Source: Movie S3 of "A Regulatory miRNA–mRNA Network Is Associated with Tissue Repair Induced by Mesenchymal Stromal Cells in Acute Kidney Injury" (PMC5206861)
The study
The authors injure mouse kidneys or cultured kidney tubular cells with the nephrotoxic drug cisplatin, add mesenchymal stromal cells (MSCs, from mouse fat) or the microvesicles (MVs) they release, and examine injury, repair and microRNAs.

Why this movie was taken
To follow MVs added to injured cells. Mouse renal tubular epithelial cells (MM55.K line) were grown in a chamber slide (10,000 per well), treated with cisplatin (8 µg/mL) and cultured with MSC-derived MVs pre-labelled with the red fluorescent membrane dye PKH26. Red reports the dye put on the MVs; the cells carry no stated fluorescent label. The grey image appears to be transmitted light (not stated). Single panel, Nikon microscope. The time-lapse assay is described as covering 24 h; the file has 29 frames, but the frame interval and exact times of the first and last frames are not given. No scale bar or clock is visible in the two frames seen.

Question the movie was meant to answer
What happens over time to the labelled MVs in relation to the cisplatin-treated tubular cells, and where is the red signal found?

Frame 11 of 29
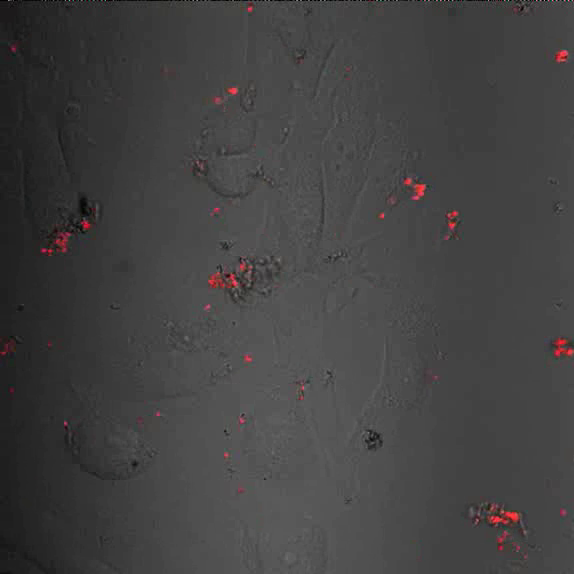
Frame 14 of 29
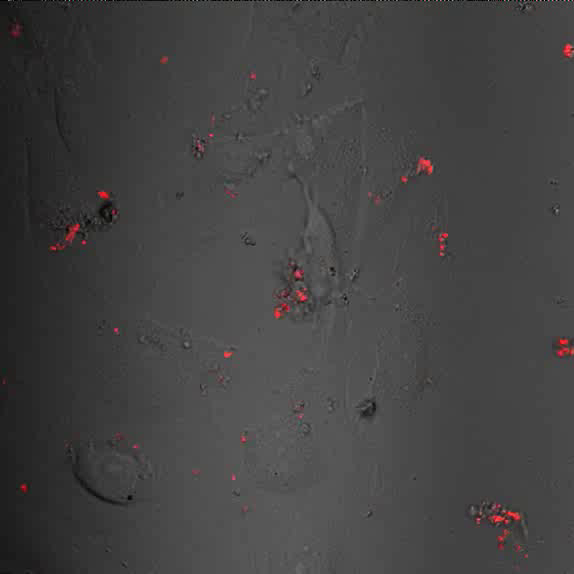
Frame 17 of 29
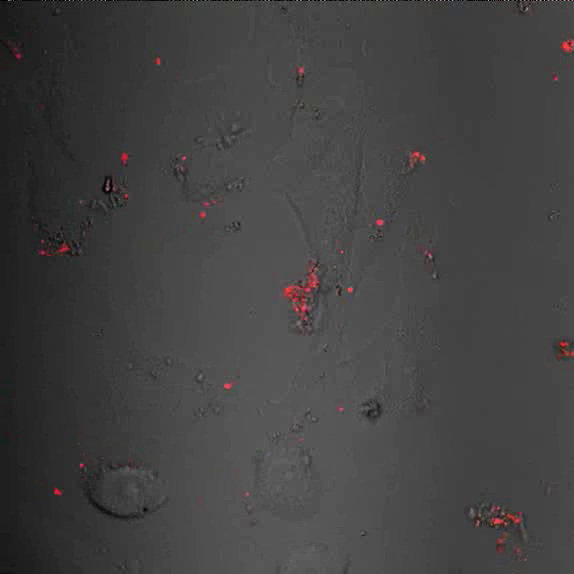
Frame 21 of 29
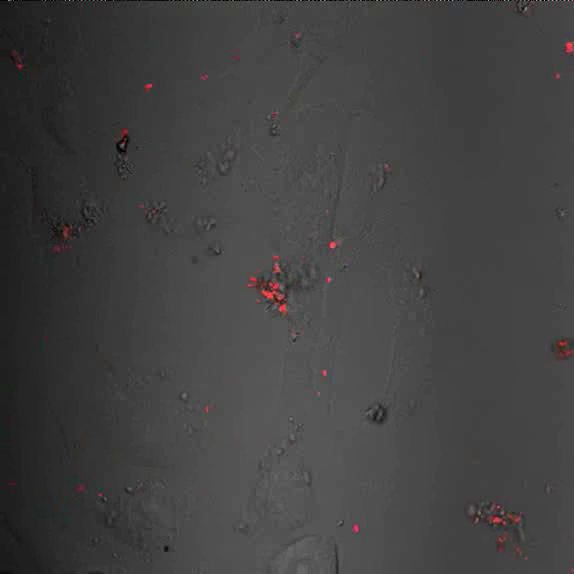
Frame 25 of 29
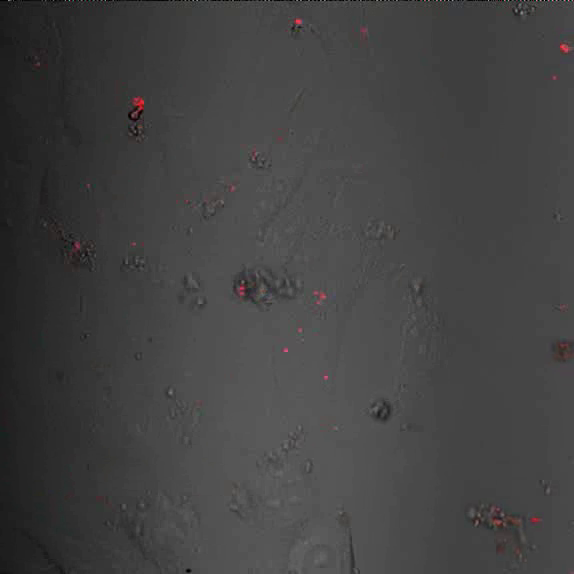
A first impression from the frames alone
A refractile dark body follows a dye spot along the same path, then joins it. The frames show a PKH26-positive spot moving away from the clump beside the upper left cell, with a dark-edged body with a bright core trailing it along nearly the same path. A string of particles stretches back to the dye-rich end at frames 16-19. The body meets the spot at about frames 19-20, breaks from the string, and the pair advances until about frame 25 before slowing. No cell body is evident beneath the route, while the cell-free clump stays anchored, so stage drift is excluded. I infer traction along an unseen lamella, retraction fibre or matrix strand, with the clump pulled between two anchors. The optical look of the body also differs from ordinary clumps, so it could be a crystal, fibre fragment or debris piece that bound dye.

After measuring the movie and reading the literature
Clumps of dye and debris hauled across cells
In one event in one movie, a dark debris body that was apparently in the clump from the start follows and joins a red dye spot, and the authors' sharper still suggests that thin flat cells, not bare ground, lie under them, so ordinary hauling of stuck debris by cells is the likeliest but untested cause.

Stated first: this is one event in one movie, and the tests that would settle its cause (cell-free wells, a membrane label, stopping actin or myosin) cannot be run here. The video itself shows no cell edge under the route.

The event is real. Beside the upper-left cell a red spot leaves a clump at frames 13-14, moves up and right, and nearly halts at frames 18-20. A dark-rimmed body with a bright core comes up behind it. Separation falls from 45 px at frame 18 to 13 px at frame 21, then stays at 12-14 px. Only frames 16-20 independently test the shared path; there the body keeps within about 8 px of it. A particle string links the body to the dye-rich clump until frame 20 and has parted by frame 21. Over frames 16-25 the body moves 88 px and the dye-rich end 5 px; two of two objects in the bare-looking right strip move 3-4 px, so stage drift is excluded.

Two corrections. A dark body with a pink core already caps the clump in frames 1-5, then blurs and sharpens again (same identity inferred). And a second red spot approaches from the other side and is lost as a separate spot at frame 25, when the joined spot grows from 104 to 184 px. That fits gathering better than one pair on one track.

Open ground is the weakest part of the first account. Figure 6E, sharper than the video, matches frame 17 and shows gap rims and granular sheet that the video hardly records; the body and spot appear to lie on the sheet side. Clumps on a neighbouring cell keep moving after its outline fades. Away from the right strip, 6 of 8 reliably tracked objects move over 40 px, so this motion is ordinary in this field. Against this, texture along the route is nearer to bare ground than to the visible cell, and one small clump apparently in a gap also moves.

I favour hauling of stuck debris and dye aggregates by flat moving cells (about 70%). Carriage of bound beads on lamellipodia (nearest paper) and of viruses along retraction fibres, and clearing of particles by sheets, are known. A hidden strand remains possible; drift is less likely because nearby clumps go opposite ways. The identity of the body cannot be told, and red need not mark vesicles, as PKH26 can form dye-protein particles.

The paper shows the body and string in its still without comment; Figures S2 and S4 do not show this assay. What is left as new is an anecdote.

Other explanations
1. Traction along an unseen retraction fibre, strand or single lamella, with the string stretched between two anchors (first reader): about 17%. For: string lengthens then parts, dye-rich end stays (5 px net) while the body goes 88 px, shared path over 5 frames. Against: no strand visible even in Figure 6E; a second spot comes from the opposite side. Differs from the favoured account mainly in the structure carrying the load. 2. Fluid drift or loose debris: about 10%. For: no cell-free well; a small clump apparently in a gap also moves. Against: nearby objects go in opposite directions (body up, neighbour clumps down), string under apparent tension. 3. Stage or focus artefact: about 3%. Against: 2 of 2 right-strip objects are still. Focus or tilt probably explains the changing look of the body. Nature of the body (crystal, fibre, plastic, debris): cannot tell.

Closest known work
Nearest: PMC5299216 (opened): objects bound near a fibroblast edge are carried over the surface towards the nucleus by actin flow (mean 46.6 nm/s); same kind of cargo movement, differs in single coated beads, optical trap, calibration and drug tests. PMC2518865 (opened): virus particles move along filopodia and retraction fibres, about 2.2 µm/min, stopped by blebbistatin; same as the strand version, different particle and time scale. PMC5691206 (opened): spreading cell sheets clear microparticles from the substrate by uptake or surface adsorption. PMC12087298 (opened): PKH26 forms non-vesicular particles resembling labelled vesicles; no such motion. PMC3303802 (opening only): MSC vesicles in cisplatin kidney injury. Left as new: only the anecdote of a solid body trailing and joining a dye spot, once.

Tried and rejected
Lamella edge under the route: background subtraction, contrast stretch, texture and temporal variation found none. Because the same video barely shows the gap rims that are visible in Figure 6E, this negative is weak, but it does count against my reading. Phase registration on the right-edge clump failed (jumps up to 24 px); template tracking replaced it. Automatic dark-body tracking before f9 jumped to other objects; the early body was judged by eye. Two of 12 template tracks were discarded as unreliable. No speeds in µm: no scale or interval. Figure pixels could not be loaded for measurement.

